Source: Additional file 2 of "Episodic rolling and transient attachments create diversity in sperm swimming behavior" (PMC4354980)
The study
The authors use high-speed imaging of mouse sperm in shallow chambers to record the flagellar waveform, the orientation of the head and the path of the cell together, in media that change flagellar beating. Some sperm swim freely; others are loosely attached (tethered) to the chamber surface at the base of the head.

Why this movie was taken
It is the example of a tethered sperm. The cells are from C57BL/6J mice (cauda epididymis and vas deferens), here in bicarbonate medium prepared without added calcium (HSB0Ca, according to the figure legend). Phase contrast, 10x objective, no fluorescent marker, single panel. The mouse sperm head is sickle-shaped and flat, so the observer can judge whether its right or left 'cheek' faces the chamber bottom. Sampled at 100 frames per second; the printed clock runs from 0.00 to 6.64 s. No scale bar; the other objects in the field are not identified.

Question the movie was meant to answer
How does a tethered sperm move over several seconds, and is its movement related to which side of its head faces the surface?

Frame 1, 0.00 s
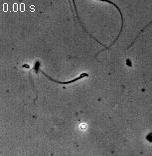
The cell being filmed is a mouse sperm, loosely attached to the chamber surface at the base of its head. Its flat, hooked head leads into a thick midpiece packed with mitochondria, then a thinner principal piece. Along the flagellum, axonemal dyneins burn ATP to slide microtubule doublets, and alternating activity on opposite sides makes bends that travel toward the tip. In sperm generally, bicarbonate activates soluble adenylyl cyclase, and the resulting cAMP and PKA signalling speeds the beat. Without added calcium, entry through CatSper channels, which usually alters bend asymmetry, should be small.

A free cell would turn this beat into forward progress. The tether should instead turn it into swinging, pivoting or rolling about the head base. The hook breaks the head's symmetry, so its direction in view can reveal which cheek faces down and whether turning depends on that.

At this instant the flagellum holds one broad bend from the midpiece into the principal piece. Its hollow side appears to lie opposite the hook, which would make it an anti-hook bend. The head lies flat enough to show its hooked outline, and the distal tail fades near neighbouring objects, probably out of focus. One frame cannot show beating or turning. The long filaments nearby are probably other sperm tails.

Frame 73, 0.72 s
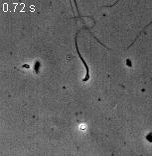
The tethered sperm is turning its beat into rocking with a net rotation. The head base stays in place while the head swings both ways about it, some 40-90 degrees per half-beat, so the tether works as a loose pivot. The bend next to the head alternates: anti-hook at 0.12 s, pro-hook at 0.16 s, anti-hook again at 0.20 s and pro-hook by 0.24 s, and so on to 0.72 s. Older bends lie farther down the principal piece, as expected when dynein-driven sliding switches sides near the head and the wave passes tipward. The cycle takes about 0.12 s, or roughly 8 beats per second.

Each beat leaves the cell turned slightly farther clockwise in this view, so six beats add up to about 100 degrees. Unequal force between the two bend directions probably produces the torque. The distal tail fades and reappears, so the beat probably leaves the focal plane.

The head outline is narrow from 0.24 to 0.40 s and paler soon after, perhaps by slight tilting. The hook ends on the same side of the cell as at the start, so a change of cheek is not evident. A second sperm's tail beats at the edge of the field and leaves it by about 0.6 s, while the long filaments beside it stay still.

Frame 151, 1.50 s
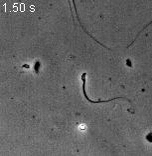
The tethered sperm keeps rocking with each beat and pivoting clockwise in this view, adding roughly a third of a turn at a fairly even average pace while its head base stays nearly in place. The head swings toward the hook at about 0.76, 0.90, 1.02 and 1.16 s, with a pro-hook bend behind it, and back at about 0.82, 0.94, 1.08 and 1.20 s, with an anti-hook bend. An opposite bend lies farther down the principal piece each time, so sliding alternates sides near the head and both bends travel tipward. Each beat, about 0.13 s long, leaves some 20 degrees of clockwise turn. Repeated gains in one direction suggest that the pro-hook and anti-hook halves push unequally, rather than that one side alone is active.

The head pales and darkens more than once, for instance pale near 0.84 s, dark near 1.20 s and pale again near 1.32 s, probably because it tilts slightly and settles back. The hook ends on the same side of the swimming axis, so the same cheek probably still faces the chamber bottom, and the turning direction is unchanged too.

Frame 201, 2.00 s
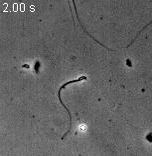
The tethered sperm rocks back and forth four times while still drifting clockwise. Its head reaches the counterclockwise end of its swing at about 1.58, 1.70, 1.82 and 1.94 s, and the clockwise end at about 1.66, 1.76, 1.88 and 2.00 s. Each beat therefore lasts about 0.12 s, or roughly 8 per second. Over the interval the cell gains roughly 70 degrees clockwise, and its tail sweeps to the other side of the head base.

The swings go with reversals of the bend next to the head: pro-hook at 1.50 s, anti-hook at 1.58 and 1.68 s, pro-hook at 1.76 and 1.84 s, anti-hook at 1.92 s and pro-hook again at 2.00 s. The dyneins therefore alternate sides, and opposite bends along one flagellum fit waves travelling tipward. Net turning, about 17 degrees per beat, probably remains because the two bends push unequally.

The hook stays on the same side of the head, so the same cheek probably faces down while the drift keeps its direction.

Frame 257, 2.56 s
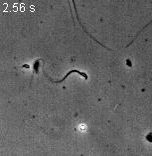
The tethered sperm keeps converting its beat into a rocking clockwise pivot, and its tail sweeps roughly another 80 degrees around a nearly fixed head base. By about 2.4 s the cell has completed one full turn since the start and repeats its opening posture. The rocking continues at about 8 beats per second: the head reaches its clockwise limit near 2.12, 2.24, 2.36 and 2.48 s, and its counterclockwise limit near 2.06, 2.18, 2.30, 2.42 and 2.54 s. The bend next to the head is pro-hook at 2.20 s, anti-hook at 2.28 s, pro-hook at 2.36 s and anti-hook again at 2.40 s, so the two dynein-driven sliding phases alternate while the pivot progresses one way.

The tighter pro-hook bend close to the head at 2.56 s is a new one. An anti-hook bend formed at 2.52 s, after the broad pro-hook bend of 2.48 s had moved tipward.

The head turns narrow and bright at 2.08 s, probably a brief tilt toward its edge that the loose tether allows. Its flat, hooked outline returns by 2.12 s with the hook on the same side, so the same cheek probably still faces down, and the turning direction is also unchanged.

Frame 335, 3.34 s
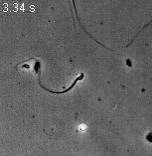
The tethered sperm rolls onto its other cheek, and its pivot reverses. At 2.68 s a strong pro-hook bend swings the head clockwise, with the hook still on its earlier side. From 2.70 s the head narrows and brightens, and at 2.76 s it is a small bright spot, as expected when a flat head stands on edge. Free mouse sperm likewise give a brief rise in light from the head at each roll (PMC6023239). By about 2.82 s the hook tip is on the opposite side of the swimming axis, which a flat head can show only by turning over. The roll takes about 0.1 s, roughly one beat. During it the head hardly rocks and the flagellum near it looks almost straight at 2.76 s, probably because the beat plane rolls with the head.

From 2.84 s the rocking resumes at about 8 beats per second, but each beat now gains counterclockwise, roughly 60 degrees by 3.34 s, and the flagellum sweeps round the nearly fixed head base the same way. Pro-hook and anti-hook bends still alternate behind the head. The dyneins therefore probably keep the same bias, with the roll mirroring its torque: in both orientations the cell turns toward its hook.

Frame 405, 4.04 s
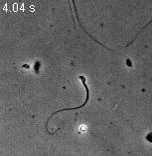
The tethered sperm keeps its new cheek down and its reversed pivot. It goes on rocking about the head base, through nearly six beats at about 8 per second, and each beat leaves it about 12 degrees farther counterclockwise. The gain is about 70 degrees in total, while the head base stays nearly fixed and the tail sweeps round the same way. This average pace, about 100 degrees per second, is close to that seen just after the roll. The hook tip now shows clearly on the side toward which the cell turns, with no sign of another roll.

The near-head bend alternates within each beat: pro-hook near 3.70, 3.80 and 3.92 s, when the head swings toward its hook, and anti-hook near 3.74, 3.86 and 3.98 s, when it swings back. The earlier bend lies in the principal piece each time. This supports torque from a fixed dynein bias that the roll mirrored in view, although a single roll cannot exclude a change in how the tether holds the head.

From 3.56 s the flagellum can be followed almost to its tip, so it probably beats nearly parallel to the surface, which would help keep the head flat.

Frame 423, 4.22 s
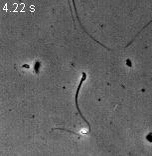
The tethered sperm completes about one and a half beats. Each rocks its head about the tether and leaves a small net counterclockwise turn. At 4.04 s the near-head bend is pro-hook. By 4.08 s an anti-hook bend has replaced it and the head has swung some 50-60 degrees clockwise, while the old pro-hook bend has moved into the principal piece and continues tipward. From 4.12 s to 4.16 s a new pro-hook bend forms and the head swings back. This shows tipward travelling waves directly, with dynein-driven sliding switching sides near the head.

Shapes at 4.04 and 4.08 s return at 4.16 and 4.20 s, giving a beat of roughly 8 per second. The recurring shape is rotated about 12 degrees counterclockwise, probably because the two bends push unequally. That step, repeated each beat, matches the average turning rate of about 100 degrees per second seen since the roll.

The hook stays on the same side wherever it is clear, so the same cheek probably faces down.

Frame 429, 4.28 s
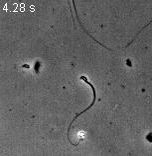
The tethered sperm makes the pro-hook half of a beat, swinging its head counterclockwise, toward its hook. At 4.22 s the near-head bend is anti-hook. By 4.24 s a pro-hook bend has begun just behind the head, and by 4.28 s it has deepened and spread through the midpiece. The old anti-hook bend meanwhile moves well into the principal piece. Sliding has therefore switched sides near the head while the previous bend travels tipward.

The head turns some 50-60 degrees over the interval while its base stays nearly fixed, so the tether yields as a pivot. The pro-hook shape seen at 4.04 and 4.16 s is back about 0.12 s later, supporting a beat near 8 per second. Net turning cannot be judged from this half-beat alone, because it is the small remainder after the opposite swing.

The hook stays on the side toward which the head swings, so the same cheek probably still faces down.

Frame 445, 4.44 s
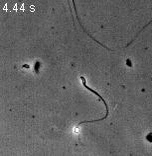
The tethered sperm completes one full beat and begins the next, rocking about its head base with little net turning. The pro-hook bend behind the head at 4.28 s moves into the principal piece by 4.32 s and reaches the distal tail by 4.36 s. Behind it an anti-hook bend fills the midpiece as the head swings some 50-60 degrees clockwise. By 4.40 s a new pro-hook bend has formed, the head has swung back and the anti-hook bend lies farther down the tail, so sliding has switched sides twice.

Shapes at 4.28 and 4.32 s recur at 4.40 and 4.44 s, again giving about 8 beats per second. The head returns almost to its former direction, but the tail lies roughly 5-15 degrees farther counterclockwise, fitting a small bias per beat.

The bright round body shifts most between 4.40 and 4.44 s as the distal tail crosses it, so the flagellum probably pushes or drags it by contact or fluid flow. That load could slightly alter the distal wave. The hook stays on the same side, so the same cheek probably still faces down.

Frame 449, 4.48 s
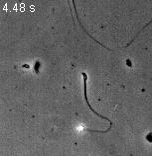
The tethered sperm makes the anti-hook part of its beat, which swings its head away from the hook. A new anti-hook bend curves the midpiece by 4.46 s, then moves into the proximal principal piece by 4.48 s, leaving the midpiece nearly straight. The older pro-hook bend meanwhile moves farther down the tail and tightens, so dynein-driven sliding near the head has switched sides while the previous wave continues tipward. The midpiece turns about 50 degrees clockwise, the return half of the rocking, so net turning cannot be judged.

The head base also moves forward by roughly half a head length, so the attachment yields as well as pivots. The tether probably has slack that the straightening midpiece takes up.

The bright round body shifts with the tail tip, staying close to it. This strengthens the case for mechanical coupling, by adhesion or fluid drag. The hook is on its post-roll side at 4.48 s, so the same cheek probably faces down.

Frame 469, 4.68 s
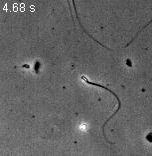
The tethered sperm runs through about one and two-thirds beats, repeating nearly the same rocking cycle and keeping a small counterclockwise gain. A pro-hook bend fills the midpiece by 4.52 s and swings the head some 70 degrees toward its hook. By 4.58 s an anti-hook bend has replaced it, the head has swung back and the pro-hook bend has moved down the principal piece, as expected when sliding switches sides near the head.

Shapes at 4.48, 4.52 and 4.56 s return at 4.60, 4.64 and 4.68 s, holding the beat near 8 per second, each time rotated about 10-12 degrees. The head base shifts and returns with each cycle, so the tether has reversible slack and is not giving way.

The head narrows and pales at 4.56 and 4.68 s, the same beat phase, so it probably tilts a little about its long axis once per beat. The hook is on its post-roll side at 4.60 and 4.64 s but unclear at 4.68 s.

The bright body returns close to its former place and stays there when the tail leaves it, so lasting adhesion is unlikely, and any coupling was brief contact or flow.

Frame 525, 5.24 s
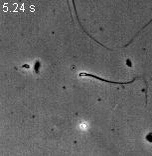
The tethered sperm keeps pivoting counterclockwise, toward its hook, but its beat now turns out of the plane of the surface. Similar shapes recur between 4.76 and 4.88 s and between 5.04 and 5.16 s, each rotated about 10 degrees or less. This fits the roughly 8-per-second beat and its small bias, and the tail sweeps some 40 degrees in total, slower than before. The near-head bend is pro-hook at 4.76 and 4.88 s and anti-hook by 4.96 s, so dynein-driven sliding still switches sides. Yet the side-to-side swing in view shrinks from about 55 to about 20 degrees, probably because the beat plane is tilting toward edge-on.

The head tilts in step with the beat. It is pale and narrow near 4.80 s, shrinks to a small bright spot at 5.02-5.06 s and again at 5.14-5.18 s, and returns to a pale oval in between. These tilts lie about 0.12 s apart and come toward the hook-side end of the swing, so the cell rocks about its long axis once per beat, farther each time. A three-dimensional beat could supply this torque, and holographic imaging has found out-of-plane waves in other tethered mouse sperm (PMC6023239). The distal tail also looks foreshortened, kinked or faded.

The hook lies on its post-roll side at 4.76 and 4.88 s but cannot be read at 5.24 s, so a second roll is not evident.

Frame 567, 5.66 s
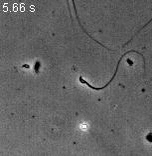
The tethered sperm tips onto the edge of its head, then rolls back onto its original cheek. Until 5.60 s no flat outline appears. The head instead flickers once per beat between a small bright spot (5.28-5.32, 5.40-5.42, 5.52 and 5.58-5.60 s) and a narrow pale oval (5.36 and 5.48 s). The cell therefore keeps rocking about its long axis in time with the flagellum, close to edge-on. The visible swing stays near 20 degrees, the net pivot almost stops, and the flagellum looks almost straight at 5.52 s. The dyneins have not stopped, since the once-per-beat flicker continues. Because a mouse sperm beats largely in the plane of its flat head, tipping the head would turn that plane toward edge-on and hide the bends.

The head then settles flat between 5.60 and 5.64 s, and a deep midpiece bend appears with it, so head and beat plane probably rolled as one. The hook now lies on its pre-roll side, and the bend is still pro-hook, toward it. Unlike the first roll, which took about one beat, this one was approached over several beats of growing tilt. If cheek sets turning direction, clockwise pivoting should resume, but one half-beat cannot yet show it.

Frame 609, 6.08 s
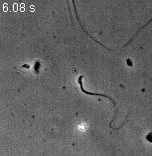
The tethered sperm resumes its clockwise pivot, as expected if its original cheek faces down again. The flat, hooked head keeps its tip on the pre-roll side and turns toward it. Between the similar pro-hook shapes at 5.88 and 6.00 s, about one beat apart, the cell rotates roughly 20 degrees, and over the whole interval the tail sweeps some 40-60 degrees around the nearly fixed head base.

The near-head bend alternates: pro-hook at 5.66 s, anti-hook at 5.72 s, pro-hook at 5.88 s, anti-hook at 5.94 s, pro-hook again by 6.00 s. The dyneins therefore still switch sides, with a net bias toward the hook. Turning has now reversed with both apparent rolls, so a fixed bias mirrored by the roll is likelier than a lasting change at the tether, though this is one cell.

The distal tail looks kinked or looped from 5.88 s, so it probably still bends out of plane, which could tip the head again.

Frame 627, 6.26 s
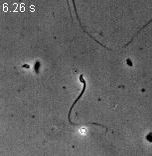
The tethered sperm completes one and a half beats and keeps pivoting clockwise, toward its hook. The pro-hook midpiece bend at 6.08 s passes into the principal piece by 6.14 s, while an anti-hook bend forms behind the head and swings it some 40-50 degrees counterclockwise by 6.16 s. A new pro-hook bend returns the head by 6.20 s, and the anti-hook phase starts again by 6.26 s, so dynein-driven sliding switches sides three times.

Similar shapes recur about 0.12 s apart, so the beat stays near 8 per second across both rolls. Each recurrence is rotated roughly 20 degrees, as in the first clockwise period, and more than the 12 degrees or so per beat on the other cheek. The fixed bias therefore probably sets direction, while the yield per beat seems to differ with the cheek, perhaps through contact with the surface or the tether.

The distal tail is sharply kinked at 6.16 and 6.20 s, probably leaving the focal plane. The bright body shifts slightly as the tail sweeps close, fitting contact or flow. The hook stays on its pre-roll side wherever clear, so the original cheek probably still faces down.

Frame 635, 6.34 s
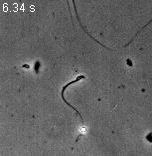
The tethered sperm makes the pro-hook half of its beat, turning its head roughly 80 degrees clockwise about a nearly fixed base. At 6.26 s the near-head bend is anti-hook. By 6.28 s that bend is moving into the principal piece, and by 6.30 s a pro-hook bend has begun behind the head, so dynein-driven sliding has switched sides. The new bend deepens and spreads tipward through 6.34 s. The head swings fastest between 6.28 and 6.32 s as this bend develops, linking the rocking directly to midpiece bending.

The previous pro-hook bend tightens into a loop near the bright body by 6.30 s, then runs toward the tip. Only a short, dark piece of tail shows beyond the body at 6.32 and 6.34 s, probably because the flagellum is steeply inclined there, as expected if the beat is still three-dimensional.

The hook stays on its pre-roll side, so the original cheek probably still faces down. Net turning cannot be judged until the return swing.

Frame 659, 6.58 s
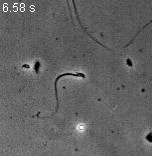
The tethered sperm runs through two full beats and keeps pivoting clockwise, toward its hook, with no new roll. The pro-hook midpiece bend at 6.34 s moves into the principal piece by 6.38 s and forms a distal loop by 6.42 s, while an anti-hook bend follows it and swings the head some 50 degrees counterclockwise. A new pro-hook bend carries the head back by 6.46 s, and the sequence repeats to 6.58 s. Matching shapes lie 0.12 s apart, each rotated about 15-20 degrees, so dynein-driven sliding alternates sides at about 8 beats per second with a steady bias.

A short, dark tail end recurs at 6.34, 6.46 and 6.58 s, always at the same beat phase and even when clear of the bright body. The out-of-plane tilt therefore probably belongs to the wave rather than to contact.

The hook stays on its pre-roll side. Within this cell, turning direction follows the cheek facing down through both apparent rolls, while beat rate hardly changes.

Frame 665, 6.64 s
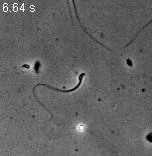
The tethered sperm ends the movie in the anti-hook half of its beat, the return swing that takes its head away from the hook. The near-head bend is pro-hook at 6.58 s, and an anti-hook bend starts just behind the head by 6.60 s. It then deepens through the midpiece to 6.64 s while the pro-hook bend travels into the principal piece, so dynein-driven sliding has again switched sides near the head. The head swings roughly 70-80 degrees counterclockwise, and its base shifts by about half a head length, again showing slack in the tether. This half-beat does not show net turning.

The dark tail end disappears by 6.60 s, as expected if the out-of-plane tilt belongs to one beat phase.

The hook stays on its pre-roll side, so no third roll is evident. Across the movie, this cell pivots toward its hook whichever cheek probably faces down. That bias persists without added calcium, so it probably needs little calcium entry.

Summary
A mouse sperm held loosely at its head base turns its flagellar beat into rocking and slow pivoting. Axonemal dyneins slide microtubules alternately on opposite sides, so pro-hook and anti-hook bends start behind the head and travel tipward, at about 8 beats per second throughout. When the head lies flat, each beat swings it some 40-90 degrees each way and leaves a small net turn, probably because the two bends push unequally.

From 0 to about 2.7 s the cell pivots clockwise in this view, by slightly more than one full turn (about 390 degrees, 150 per second). Between 2.70 and 2.82 s the head goes edge-on and its hook changes sides, so the cell rolls within about one beat. Pivoting then becomes counterclockwise, by nearly two-thirds of a turn until about 5.5 s, at 100 degrees per second and slower after 4.7 s. From about 4.8 to 5.6 s the head tilts edge-on once per beat and the visible swing shrinks to about 20 degrees. By 5.64 s the hook is back on its original side, and clockwise pivoting continues to the end. The beat rate barely changes, so the rolls probably redirect a constant bias.

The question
Over several seconds, the tethered sperm rocks with each beat and pivots slowly about its head base, sometimes rolling over. Its turning direction follows the cheek facing the surface: with either cheek down, it turns toward its hook. Hook position at 0.00 and 6.08 s (clockwise periods), against 3.34 and 4.44 s (counterclockwise), shows this, and matched beat phases (4.28/4.40 s, 5.88/6.00 s) show the net turns.

The movie answers the movement part clearly. The cheek association holds through two rolls, both seen as edge-on transitions, but in one cell. The cheeks cannot be named left or right without knowing the viewing side. In other work, mouse sperm that do not roll circle clockwise on the left cheek and counterclockwise on the right (PMC6023239); if that holds here, the clockwise periods are left-cheek-down.

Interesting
1. The turn per beat differs with the cheek: about 17-20 degrees in both clockwise periods, but about 12 counterclockwise at 2.9-4.7 s. The return to the higher value after the second roll makes a simple drift unlikely, but the cause is unknown. The two cheeks may contact the surface or the tether differently. Test: measure every beat in many cells through repeated rolls.

2. Before the second roll the head tilts toward its edge once per beat (4.8-5.6 s), and a dark tail end recurs at one beat phase at 6.34, 6.46 and 6.58 s. The beat therefore probably tilts out of plane each cycle, as holographic imaging found in other tethered mouse sperm (PMC6023239). The head flicker is fairly certain; that it drives the roll is a guess, and the first roll came without such a build-up. Test: fast three-dimensional tracking in chambers of different depth.

3. The bias toward the hook persists without added calcium, so it may be built into the axoneme, its accessory structures or the asymmetric head. This is tentative, since residual or stored calcium could contribute, and without external calcium CatSper channels can carry sodium instead (PMC2729922). Test: compare buffered calcium levels, calcium-store depletion and CatSper-null sperm.

